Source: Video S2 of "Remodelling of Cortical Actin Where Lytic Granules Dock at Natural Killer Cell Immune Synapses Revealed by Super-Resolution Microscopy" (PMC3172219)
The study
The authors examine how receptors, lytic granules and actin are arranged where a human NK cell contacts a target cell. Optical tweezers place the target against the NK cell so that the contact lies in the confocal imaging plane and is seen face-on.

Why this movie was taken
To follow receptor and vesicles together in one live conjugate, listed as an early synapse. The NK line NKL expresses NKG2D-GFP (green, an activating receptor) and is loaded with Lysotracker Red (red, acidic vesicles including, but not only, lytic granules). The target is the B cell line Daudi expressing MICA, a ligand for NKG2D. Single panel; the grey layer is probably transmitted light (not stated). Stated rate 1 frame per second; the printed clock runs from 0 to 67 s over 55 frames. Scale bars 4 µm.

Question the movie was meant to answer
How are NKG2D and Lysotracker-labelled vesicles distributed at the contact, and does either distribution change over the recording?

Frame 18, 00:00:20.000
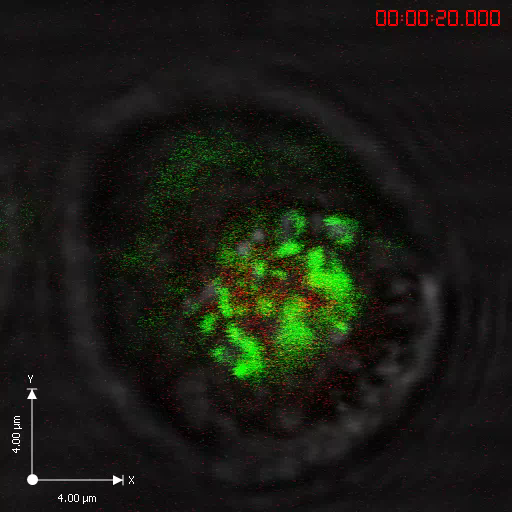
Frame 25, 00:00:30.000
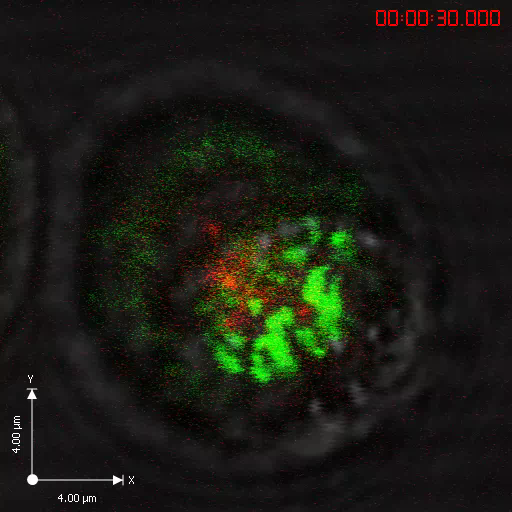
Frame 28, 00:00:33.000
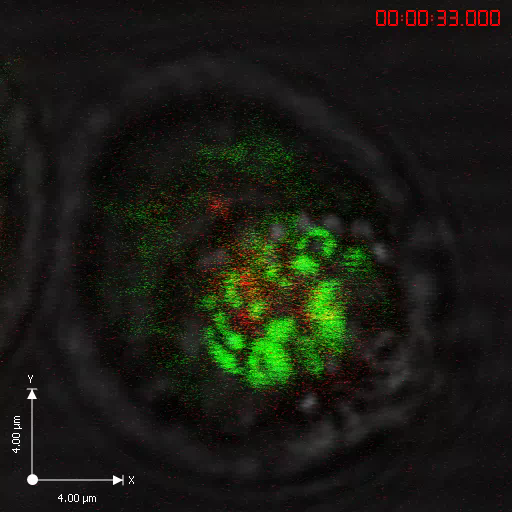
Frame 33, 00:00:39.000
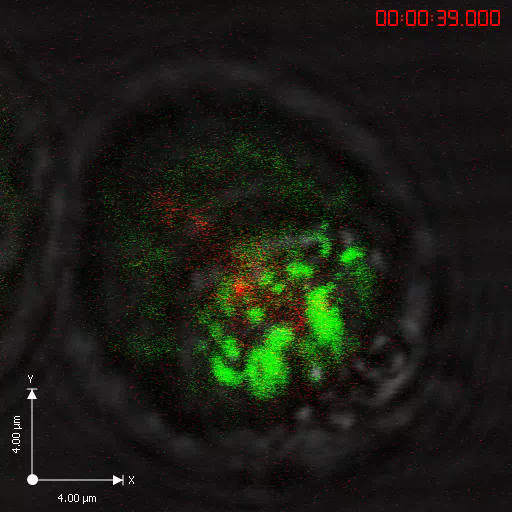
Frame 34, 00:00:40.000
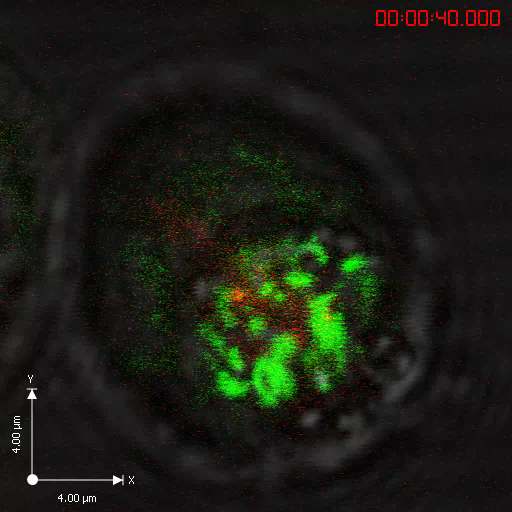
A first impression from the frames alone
A satellite NKG2D domain may occupy one outer site for about 50 s. Frames: the notes treat the outer patch, hook, cluster and crescent as episodes. Seen in sequence, NKG2D occupies nearly the same outer site at 15-21 s (hook), weakly at 23-24 s, at 27-40 s (cluster), 45 s (hook), 47-49 s (hazy), 51-61 s (compact crescent) and 62-67 s (elongated strip running along the border). It joins the arc briefly near 60-65 s and separates again. Inference: this may be one lasting satellite, such as a receptor-coated protrusion or fold, that changes shape and touches the main synapse intermittently. It could exchange receptor with the border or hold a second small contact. Depth changes could produce part of the series.

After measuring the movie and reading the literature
One receptor cluster lingers outside the main ring
In one pair of cells, a cluster of activating receptors lingers just outside the main ring where a killer cell touches its target, but most clusters in that minute move just as little, and it may be joining the ring by the end of a later film.

The tests that would decide what this structure is (z-stack, membrane dye, photobleaching) cannot be run on these films, and one test that could be run came out against a special satellite. What follows concerns one cluster in one cell pair.

When an NK cell meets a target, NKG2D microclusters form, move generally inward and make a ring within 2-4 minutes in 67% of cases. The first reader linked several patches outside that ring into one lasting satellite.

The link holds. Two faint outer spots, present in the first seconds, fuse into the hook by about frames 20-24. Over frames 14-55 the signal is separate in 35 of 42 frames at a high threshold and 31 of 42 at a low one; it joins the arc in 3 and 10 frames respectively. After registration it stays 3.5-4.0 µm from the contact centre while its bearing drifts from 56° to 19°, so it keeps a radius, not a site.

That steadiness is not special. Tracked the same way, 19 other clusters early and 12 late shifted radially by at most 0.43 and 0.58 µm. Only one of the two founding spots moved inward; the other did not.

Focus explains part of the series. The fade near 23 s follows the neighbouring arc (0.94) and opposes the far border (-0.82), as a tilt would. Growth between frames 30 and 41 starts as haze that sharpens.

Video S3, the same pair later, shows a patch on the same side, separate in 15 of 20 frames at threshold 60. At threshold 40 it is separate in only 7, and by the end the gap has nearly closed. It may therefore be merging slowly. Figure 2A shows a detached patch at t+240 s; that it is the same object is inferred. In the one independent pair filmed, Video S1, most peripheral tails join the ring, though a fainter spot stays out for about 83 s.

The likeliest reading (about 65%) is an ordinary peripheral microcluster not yet clearly merged. A fold cut by the plane, or a border continuous in 3D, remains possible. Receptor exchange, a second functional contact and any holding mechanism are untested.

The paper pictures the patch, but the passages I read do not mention it. Microclusters that do not go to the centre are already known in T cells (PMC12936205). This is a new case of a known kind, of modest interest.

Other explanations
1. Receptor-bearing fold or protrusion cut by the plane, about 20%. FOR: hazy early frames, hook and crescent shapes, curved Vav1-GFP sheets beside a synapse in Fig S2A. AGAINST: compact in S3; transmitted light shows nothing consistent there, though that layer is weak. Not testable without a membrane dye.
2. Continuous border in 3D merely cut by the slice, about 15% as the whole story. FOR: joins at low threshold in S2 (10 of 42 frames at threshold 60) and in most S3 frames at threshold 40 (13 of 20); focus modulates it. AGAINST: separate in 15 of 20 S3 frames at threshold 60 while the ring goes in and out of focus. The test needed, a z-stack, is absent.
3. Unrelated structures visiting one place, about 10%. FOR: weak identity at frames 8-10, 21-25 and 35-36; the lower limb of the hook may be a newcomer. AGAINST: smooth registered path.
4. Receptor exchange or a functional second contact: untested; no support either way.
These overlap and need not add to 100%.

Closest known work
NEAREST: PMC3172219 (source, opened): the same cells, peripheral NKG2D microclusters and ring formation; the patch is visible in its Fig 2A. What is left as new is only the registered track of one cluster that had not clearly merged.
PMC12936205 (opened): in primary T cells on bilayers ~40% of motile TCR microclusters move outward, so failure to go to the centre is known. Differs: TCR, planar bilayer, active outward motion.
PMC2707003 (opened, passages): NKL cells on NKG2D ligation spread with ruffled lamellipodia and a dynamic actin ring; it cites Varma 2006 for signalling in peripheral microclusters of T cells. No cluster lifetimes in the passages read.
PMC5638602 (abstract only): multifocal Th2 synapses. Differs: T helper cell, whole-contact pattern.
My seven searches did not return a paper on a lasting NKG2D satellite in a face-on cell-cell synapse; that is a limited search.

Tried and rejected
Special stall at a fixed radius: rejected by the null; other clusters hold radius equally well.
Inward arrival of the whole satellite: only spot A moved in; B did not.
Fixed-site reading: bearing drifts from 56° to 19°.
Annulus occupancy by angle: the annulus included the ring, so many sectors score as high; it gives no evidence of uniqueness.
S1 automatic tracks: the 220-259 track near the centroid is a segmentation artefact; the 119-183 spot was checked by eye.
S3 frame 18 tracker jump, and threshold-110 gaps at S3 frames 4-7, where the ring is too dim for the segmentation: ignored.
Growth at frames 30-41 as recruitment: not accepted, refocusing occurs together with it.
Transmitted-light test for a protrusion: inconclusive.

